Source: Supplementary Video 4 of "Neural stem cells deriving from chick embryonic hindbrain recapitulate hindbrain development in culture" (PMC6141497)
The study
The authors dissociate hindbrains of chick embryos (stage 18 HH, about 3.5 days) into single cells, grow them in culture, where they form floating cell aggregates and neurospheres, and examine how these form and which cells they contain.

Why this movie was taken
It is part of the live-imaging description of cell and aggregate behaviour early in culture. Hindbrains were electroporated in the embryo at stage 15 HH with a GFP plasmid, dissected at stage 18 HH, dissociated and seeded densely (1.5 × 10^5 cells/ml); imaging began one day later. Green is GFP, marking electroporated cells and their descendants, so many cells are unlabelled; the grey image is transmitted light and shows all cells. Single panel, 10x objective. The red and blue circles were added by the authors to mark areas to follow. The methods give one image every 5 min, with cultures followed for up to 18–24 h; no clock or scale bar is visible, so the exact span of this file is unsure.

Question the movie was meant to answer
How do aggregates of hindbrain cells behave over time in culture, in shape, position and relation to one another?

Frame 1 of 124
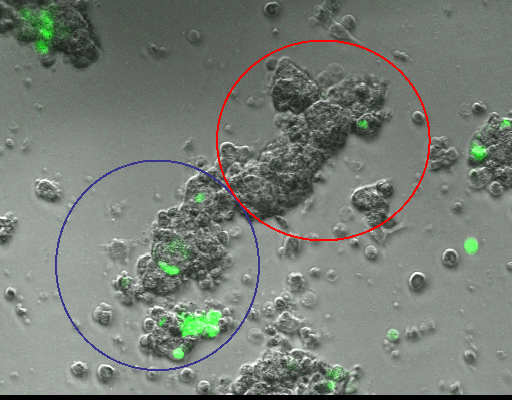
Hindbrain cells from a chick embryo of about 3.5 days are rebuilding contacts that dissociation broke. At this stage the hindbrain supplies both progenitors and differentiating neurons: in earlier work, cells stained for Sox2 and neuronal tubulin were about 60% Sox2 only, 25% both and 13% tubulin only (PMC4938926). In other neural cultures such cells re-adhere through cadherins, N-cadherin especially, and actomyosin tension then rounds and compacts loose clumps; progenitors dividing inside can enlarge them into neurospheres. The movie asks whether aggregates stay put, change shape, merge or come apart.

One day after seeding, aggregation is well under way but unfinished. Many cells already sit in dense clusters, while single round cells, some probably dying, remain between them. The largest aggregate is an elongated chain of lobes spanning both circled areas, which suggests several smaller clumps have joined without yet rounding up. Its lower part has a knobbly edge where individual cells bulge out, and a loose spur there carries one weakly labelled cell, so cohesion is probably weaker than in the smoother, darker lobes. A separate small cluster lies just below it, across a narrow gap. A few cells have put out thin processes, apparently gripping the substrate.

GFP marks only electroporated cells and their descendants. The strongly labelled group in that small cluster could be sister cells or re-associated neighbours; either way, it is a natural tag for following whether the two aggregates meet and mix.

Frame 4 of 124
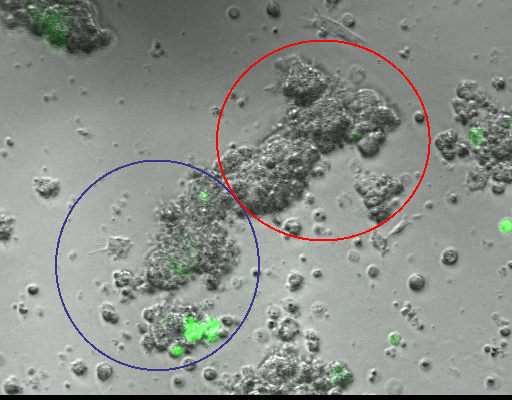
Over these roughly 15 minutes (at 5 min per image), the joined aggregate begins to tighten at its upper end while keeping its elongated shape. The top lobe settles against the middle mass, the notch between them becomes shallower, and the lobe beside them looks rounder. Growing cell–cell contact and cortical actomyosin tension probably drive this; cell division is too slow to explain it. The plane of focus also shifted, so the lower part's smoother look and its dimmer, blurred GFP cannot be read as compaction or lost expression.

The lower aggregate and its GFP-rich neighbour remain separate. The labelled cells in that neighbour shift against one another but stay together, so their contacts hold while allowing some movement. The spiky cell beside the lower aggregate stays in place on thin processes, consistent with substrate adhesion. By contrast, a free, round GFP-positive cell jumps back and forth between images, as a cell drifting unattached in the medium would.

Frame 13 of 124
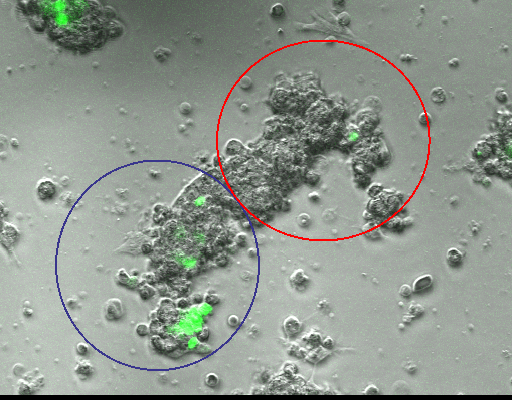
Over about 45 minutes, the GFP-rich cluster draws in and all but closes the gap to the lower aggregate. Its strongly labelled cells gather from a sideways projection into a denser group and swing toward the aggregate as a unit. This suggests firm mutual adhesion and contractile tension, perhaps with traction or fine processes pulling across the gap; contact is probable, but no labelled cells have visibly crossed. The spiky cell also reaches the aggregate's flank, spreading as a thin sheet, so it is migrating or being pulled in.

Higher up, the top lobe is now continuous with the middle mass. The side lobe instead loosens and stretches toward the small satellite cluster, nearly meeting it, so its earlier rounding did not last: the aggregate behaves as a deformable, partly anchored tissue. Neighbouring aggregates do not converge on this one in any common way: one moves away while another edges slightly closer, so attraction is local, not general. Sharper focus probably explains the crisper cells and brighter GFP.

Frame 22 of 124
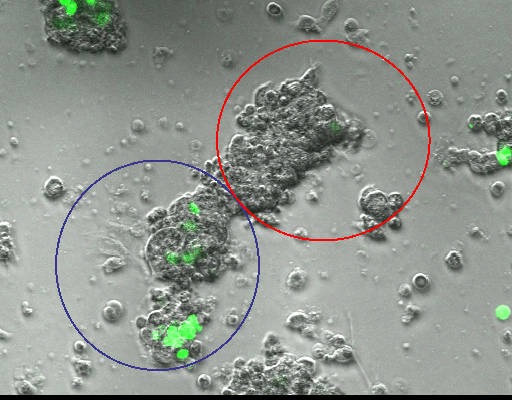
The aggregate is now compacting around two local centres, with the neck between them narrowing, so it is not yet rounding into one sphere. In the upper half, the side lobe gives up its reach toward the satellite cluster and is drawn steadily into the main mass until only a stub remains. The satellite stays behind, so they probably never formed a load-bearing contact. Whole-lobe retraction in about 45 minutes fits actomyosin contraction and maximised cell–cell adhesion, possibly aided by loss of substrate grip. A pointed cell with fine processes emerges from the top surface in the last images, facing spread cells above.

The lower half also rounds and gains a smoother edge, while its labelled cells change spacing, suggesting internal rearrangement, though focus may contribute. Its loose spur swings down and becomes a bridge to the GFP-rich cluster, carrying a weakly labelled cell to the junction; the strongly labelled cells stay together on their own side. The two clumps are joined, with mixing so far limited to this border. A spread cell with fan-like processes remains apart beside the flank; if it is the earlier spiky cell, it was not incorporated.

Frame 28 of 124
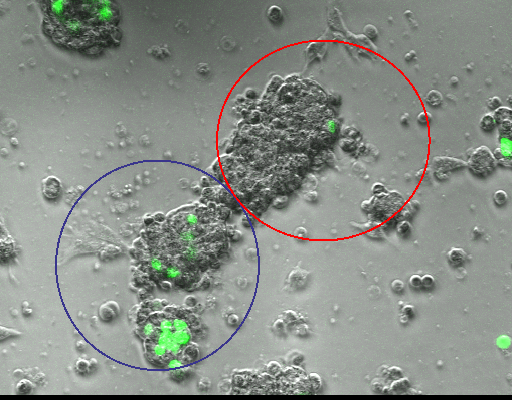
The aggregates keep contracting around separate centres, and this now strains their connections. The GFP-rich cluster rounds up with its labelled cells packed tightly together, while the bridge to the lower aggregate thins to a strand of loose cells on one side. Contraction within each clump probably outweighs the bridge's weak adhesion, so their earlier joining has not become fusion. No strongly labelled cell crosses, but the weakly labelled cell from the lower aggregate's spur moves along the bridge and by the end lies against the GFP-rich cluster, so single cells can change sides through such a link.

The lower aggregate's labelled cells shift away from the neck, two of them toward its lower flank, suggesting tissue flow or slight rotation. That flank advances toward the fan-shaped cell, now linked to it by a process: traction by this cell is plausible but unproven.

The upper mass becomes smoother and denser. Its pointed cell crawls off the surface toward the spread cells above, trailing a thin strand, while the side stub draws down to a small clump held by a narrow contact. Compaction thus leaves some weakly held cells outside, or lets them leave.

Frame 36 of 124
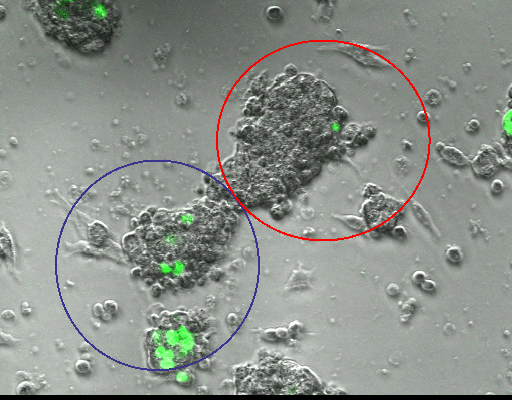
The GFP-rich cluster now breaks free of the lower aggregate: the last loose cells bridging them part within the first 15 minutes, leaving a clear gap. Contact was therefore reversible, probably because adhesion within each clump exceeded adhesion between them. It was not without exchange: the weakly labelled cell that came from the lower aggregate's spur goes with the GFP-rich cluster and settles into its edge. The strongly labelled cells mostly stay together, though one slips out through the cluster's far edge and sits just outside beside unlabelled cells.

The lower aggregate does not round up. It tapers toward the neck, which still holds, while its opposite flank stays joined to what now look like at least two spread cells rather than one fan-shaped cell. It is probably held in tension between these attachments. Its lower edge becomes knobblier, and two labelled cells there meet, flatten along the margin, then become rounder side by side, evidence of local rearrangement.

The upper mass stays compact. The cell that crawled off its top joins the spread cells above and breaks its strand within about 10–15 minutes, so it has left for good in this interval, while the side clump stays attached. Spindle-shaped cells now extend beside the satellite cluster, probably migrating out of it.

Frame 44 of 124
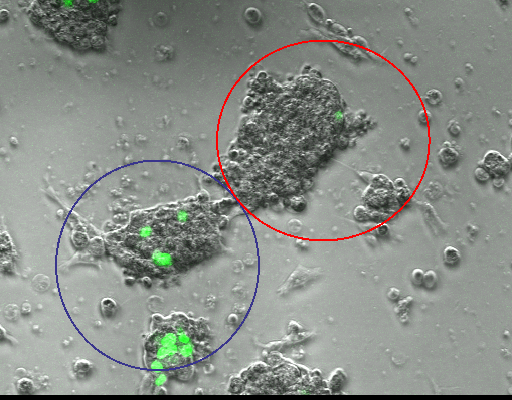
The lower aggregate is now being stretched between its two attachments, and the neck to the upper mass is giving way. Over about 40 minutes its body and labelled cells shift away from the neck toward the spread cells on the far flank, which it now meets in a tapered point. The neck, still broad at first, draws out late in the interval into a thin strand. Its taut, smooth upper edge fits cells under tension, with the spread cells' traction and the aggregate's own contraction probably both contributing. Fine processes also appear on the margin near the neck, perhaps newly exposed cells gripping the substrate.

The two labelled cells near the lower edge slide together into one compact patch, most likely overlapping rather than fusing. The GFP-rich cluster stays separate; its labelled cells keep rearranging, and another now bulges at its far edge.

The upper mass loses a cell to the satellite cluster. The cell first extends a process across the gap, its tip meets the satellite, and its body then slides over within about 10 minutes, still trailing a thin tail to the upper mass. A process can therefore guide a cell from one clump to another, as well as link them.

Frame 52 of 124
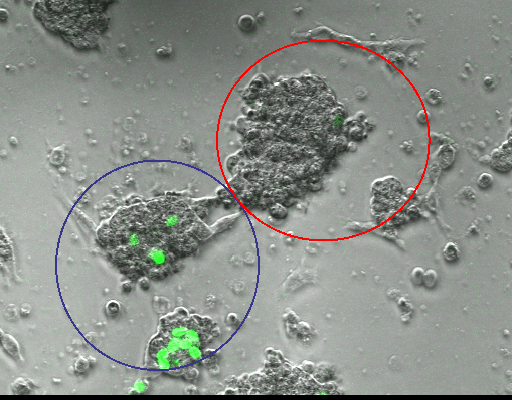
The lower aggregate now lets go on its far flank and starts to round up, while its link to the upper mass survives as a few stretched cells. The far end first draws into a sharper point, then retracts into a blunt, smooth edge over the last 15–20 minutes. Loss of grip by the spread cells, or their incorporation, probably lets cortical tension dominate. A thin spindle cell remains beside that flank.

At the neck, a second spindle-shaped cell emerges below the thin strand within about 15 minutes and thickens between the aggregates. It may carry load or be migrating along the gap; its identity is unknown.

The paired labelled cells separate slightly, then overlap again, which supports sliding rather than fusion. In the GFP-rich cluster the labelled cell already outside the far edge moves further off, while the others rearrange but stay together. The cell that crossed to the satellite cluster is taken into its outline within about 5–10 minutes and its tail to the upper mass vanishes, so the link was the trail of a passing cell. Spindle cells lengthen around both, consistent with migration on the substrate.

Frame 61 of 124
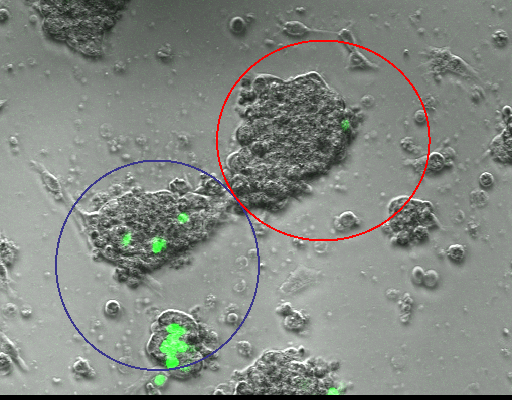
The two main aggregates are rejoining: the neck, which earlier looked ready to fail, is rebuilt within about 45 minutes. The spindle cell first reaches the upper mass while rounder cells thicken the strand above it. The gap between these two bridges then narrows and closes over the last 15–20 minutes, leaving one continuous taper of tissue. Cells probably crept along the bridges and zippered together through adhesion, so bridging cells can seed re-fusion as well as bear load.

The lower aggregate's rounding was therefore brief. Its outer two labelled cells move steadily apart along its length, one toward the neck, which supports real tissue stretching. A spindle cell pulling outward from the far flank, still touching it by a process, may contribute.

The upper mass largely draws in its side clump. The GFP-rich cluster becomes smoother and rounder but stays separate, its shed labelled cell now close by again. The satellite cluster moves away, and the spindle cell stretched toward it detaches and rounds within about 10 minutes, either from lost grip or entry into mitosis.

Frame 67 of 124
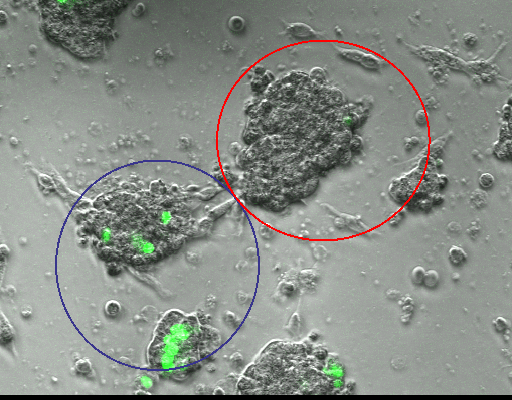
The rejoined neck fails to consolidate: over about 30 minutes the continuous taper opens into separate strands of stretched cells, so the last note's re-fusion was only temporary. Gaps appear by about 10–15 minutes. The lower strand then lengthens into a spindle-shaped cell ending in a thin tip near the upper mass, while the upper strand stays beaded. Both masses draw back, and the lower aggregate's labelled cells all shift toward its far flank, so the whole body moves. Its own contraction and traction by the spindle cell there, whose linking process shortens and thickens, probably overcome the young neck adhesion. Fine processes lengthen toward the GFP-rich cluster but do not reach it, and that cluster stays intact and separate.

The upper mass's side clump bulges out again, so it was not stably absorbed. The satellite cluster meets the cells above and merges with them. The nearby rounded cell re-spreads into a spindle without visible division, favouring temporary loss of grip over mitosis.

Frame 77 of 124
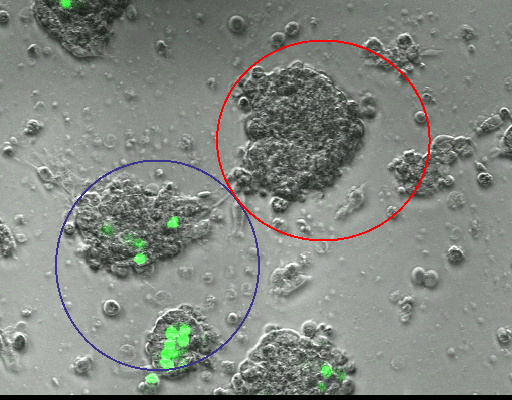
The two main aggregates stay tethered rather than fusing. The strands still span the gap midway through these 50 minutes; their cell bodies then seem absorbed into the lower aggregate's broadening neck end, leaving mostly thin processes, with one spindle cell standing in the gap below them. The labelled cell nearest the neck shifts that way, while the lower pair separates, one reaching the margin. The aggregate is therefore probably stretched and rearranging internally under opposing pulls. Its fine processes toward the GFP-rich cluster lengthen until they meet or nearly meet its border for about 20 minutes, then vanish within an image or two, so this touch pulls nothing together.

The upper mass rounds further, though its side clump ends up beyond a smoother margin. The GFP-rich cluster's labelled cells change from one column to roughly two rows, exchanging neighbours without dispersing.

New aggregation continues: spindle cells above the upper mass shorten, round and gather into a clump. Below the neck, a teardrop cell stretched between a loose group and the neighbouring aggregate lets go of the aggregate and is pulled into the group, which compacts within about 15 minutes. Another spindle cell above rounds for about 25 minutes and then divides into two similar round cells, so some cells are still proliferating.

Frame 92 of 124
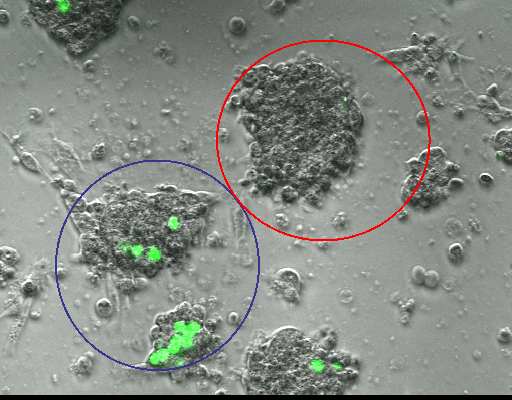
The two main aggregates finally let go of each other, after what looks like one more cell passing between them. A spindle-shaped cell body lies along the tether at the upper mass's corner for about 20 minutes, then appears in the gap and is taken into the lower aggregate's neck corner by about 55–60 minutes. It probably slid along its own process, though two cells cannot be excluded. The tether behind it thins and parts in the last 10–15 minutes; the upper mass pulls in its neck corner while the lower aggregate keeps a pointed tip.

The lower aggregate does not round up once freed. Its far flank straightens along a chain of cells running to outlying spindle cells, suggesting it is still anchored and under tension. Its lower edge bulges toward the GFP-rich cluster behind lengthening processes, then draws back without joining; meanwhile the two lower labelled cells overlap, then separate into a row with a third.

The GFP-rich cluster recaptures its shed labelled cell within about 25 minutes, so that loss was reversible, and its labelled cells realign into an oblique band. Above the upper mass, the two daughter cells spread and move apart still joined by a thin strand, probably the last bridge of cytokinesis. The clump beside them re-spreads, then partly regathers, whereas the satellite cluster loses its neighbouring cells and compacts.

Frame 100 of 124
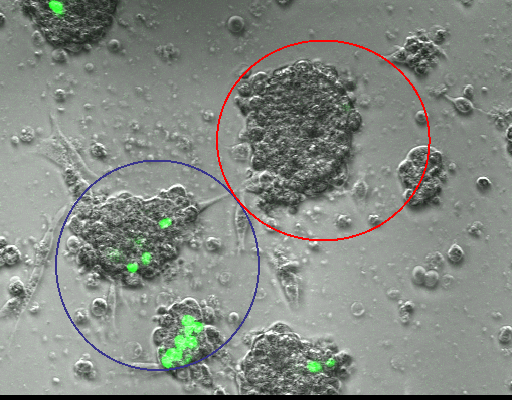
Freed from its partner, the lower aggregate now rounds up, mostly in the last 15–20 minutes. Its neck corner stays sharply pointed at first, then draws back into a blunt lobe, leaving a single thin process aimed at the upper mass. Tissue tension had probably held that corner out, with only this process still gripping. The straight far flank also relaxes into bulging round cells as its outlying chain shortens, while a neighbouring spindle cell lengthens along that side. A loose clump beneath the lower edge is drawn in. The labelled row breaks up: one cell shifts to the lower margin and another faint one appears above, perhaps moving into focus.

The upper mass sends loose cells back toward the process, nearly closing the gap, so the separation may not be final.

The GFP-rich cluster stays apart as its labelled band steepens. The satellite cluster compacts and smooths, and the clump above it regathers with shorter processes, while the loose group below the neck spreads into a spindle form.

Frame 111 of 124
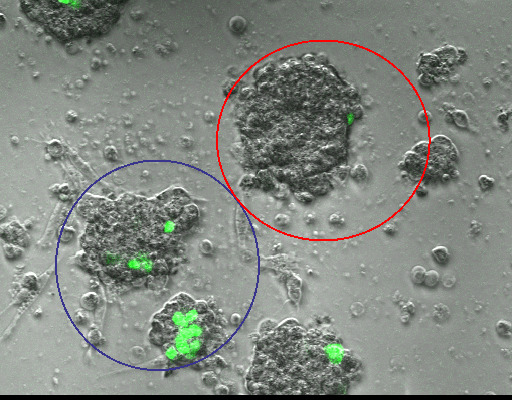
The two main aggregates reach for each other once more and then part, so the near-contact noted earlier did not become fusion. For about 35 minutes the lower aggregate's neck corner is drawn out behind its process, whose tip meets or nearly meets the upper mass's loose edge cells. Over the last 15–20 minutes the process thins and shrinks to a stub, the corner blunts, and the upper mass pulls its edge back. A tether this slender probably cannot resist contraction on both sides. The lower aggregate's far flank also draws inward, leaving spread cells outside.

Inside it, the lower labelled cells shift and regroup into a pair along the lower edge. The GFP-rich cluster's band loosens into a broader, more upright group, one cell slightly apart, yet no labelled cell crosses to its neighbour. A faint labelled cell in the upper mass becomes clear at the margin, by moving outward or into focus.

The satellite cluster becomes broader and less smooth, so its compaction was partly reversible, while the clump above loses its long processes. The spindle-shaped group below the neck extends toward the neighbouring spindle cell.

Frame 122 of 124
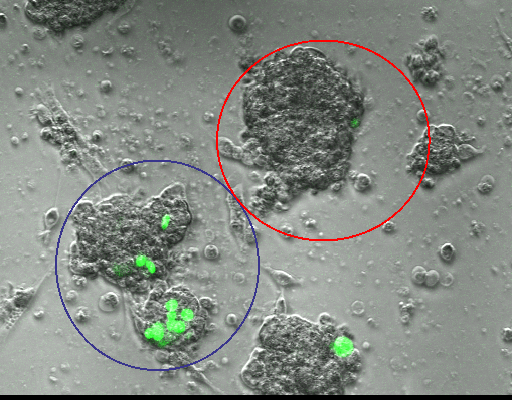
The GFP-rich cluster renews contact with the lower aggregate, closing most of the gap over about 55 minutes. A cell on a long process hanging from the aggregate first swings across and fastens to the cluster's flank within about 25 minutes. The cluster's labelled cells then shift by roughly one cell diameter toward the aggregate while the spindle-shaped tether lies taut along both, and their edges touch by the end. The order suggests that this bridging cell pulled the clumps together, though the aggregate's own loose edge cells also advanced. The labelled cells spread from one upright group into a looser arrangement, but none visibly crosses. This is contact, not proven fusion.

Other cells also act as connectors. Below the neck, the loose group resolves into two process-bearing cells; one reaches the neighbouring aggregate with a process and its body is drawn down to it, probably by contraction, while the triangular second cell stays linked behind. A spindle cell similarly docks on the satellite cluster.

The upper mass again sends loose cells toward the spindle cell in the gap, without rejoining its former partner, whose neck corner remains angular. Beyond that aggregate's far flank, a small clump joins the outlying spread cells within about 20 minutes, then moves outward along them. Aggregation therefore remains a dynamic exchange of contacts.

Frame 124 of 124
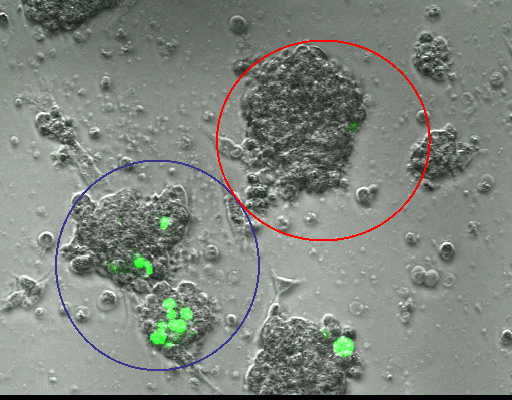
The contact between the GFP-rich cluster and the lower aggregate holds through these last 10 minutes or so, but stays narrow. Unlabelled cells bulge at their meeting edges, and the labelled cells keep nearly the same arrangement on either side, so the movie ends with adhesion but no demonstrated fusion or mixing.

The clearest change is loss of spreading around the lower aggregate's far flank. Its lower corner first stretches into a point, then pulls back into bulging round cells. The spindle cell beyond it rounds within one image and stays round, while the outlying spread cells shorten their processes. Weakened substrate grip probably lets cortical tension dominate; early mitosis could also explain the single rounded cell.

Meanwhile, the small clump beyond the upper mass compacts. The connector cell below the neck is taken into its neighbouring aggregate until only a peak on the surface marks it, and the triangular cell behind it stays tethered to that peak by a thin process. The two main aggregates remain separate, so their early union was not a stable endpoint.

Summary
Dissociated hindbrain cells rebuild tissue by re-adhering and contracting, while spread cells and fine processes couple clumps to each other and probably to the substrate. The balance between cohesion within clumps, adhesion between them and outside traction probably sets each aggregate's shape. Times assume 5 min per image, about 10 h in all.

At the start, a chain of lobes spanned both circles. Over about 2 h it compacted around two centres, and the upper lobes became one dense mass. The GFP-rich cluster joined the lower aggregate through loose cells by about 1.75 h, then broke free near 2.5 h, keeping one weakly labelled cell from the other side. The neck between the main aggregates thinned by about 3.5 h, was rebuilt by 5 h, reopened by 5.5 h and parted near 7.5 h. They reached toward each other again near 9 h without fusing. The GFP-rich cluster touched the lower aggregate again by about 10 h, after a bridging cell fastened to it. Strongly labelled cells rearranged without changing clump, but a few single cells did change: the weakly labelled one (frames 17–36), one from the upper mass to the satellite (frames 41–45), and probably one along the last tether (frames 81–90). One free cell divided (frames 68–73).

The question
The aggregates are deformable and mobile, and they join and separate repeatedly. The main event is separation: one elongated aggregate resolves into two (frames 1, 28, 61, 92, 124). The upper one becomes compact and rounded (frames 1, 28, 92), whereas the lower one alternates between stretched and rounded forms and drifts away from its partner. Lobes within the upper mass merge, but the two circled aggregates rejoin (frame 61) and then separate (frame 92). The GFP-rich cluster joins, leaves and regains contact (frames 22, 36, 122–124). The movie answers clearly for shape, position and reversible contact in this field. It answers only partly for fusion, because most cells are unlabelled and depth is unresolved. Another movie of the study, which appears to show this same field more widely, follows what look like the lower aggregate and the GFP-rich cluster into one rounded body, so the late contact here may be the start of fusion. Cell types are not identified.

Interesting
First, spread, spindle-shaped cells sit at the aggregates' anchors and bridges, and shape changes coincide with their attachment or rounding (frames 44–52, 113–124). They may pull on aggregates; I am moderately confident. Laser-cutting single bridges and measuring recoil, with traction-force imaging, would test this. Staining for Sox2, neuronal tubulin and HNK-1, which in the stage 18 hindbrain marks rhombomeres rather than boundaries (PMC4938926), would help identify them.

Second, tethers also carry cells between clumps (frames 17–36, 41–45, probably 81–90), and another movie of the study shows a cell moving on a cable between two neurospheres. So labelled cells that rearrange yet largely stay together (frames 52–92) suggest clumps that are fluid inside, with borders that limit mixing but leak single cells. I am confident of the first two transfers, less so of the border. Two-colour populations imaged in 3D, with N-cadherin blocked or not, would test it.

Third, the lobes of the upper mass fuse durably while the main neck repeatedly fails. Contact area, tension or cell composition could decide this; it is a guess. Bringing matched aggregates together on non-adhesive and adhesive surfaces, with or without myosin inhibition, would separate these.

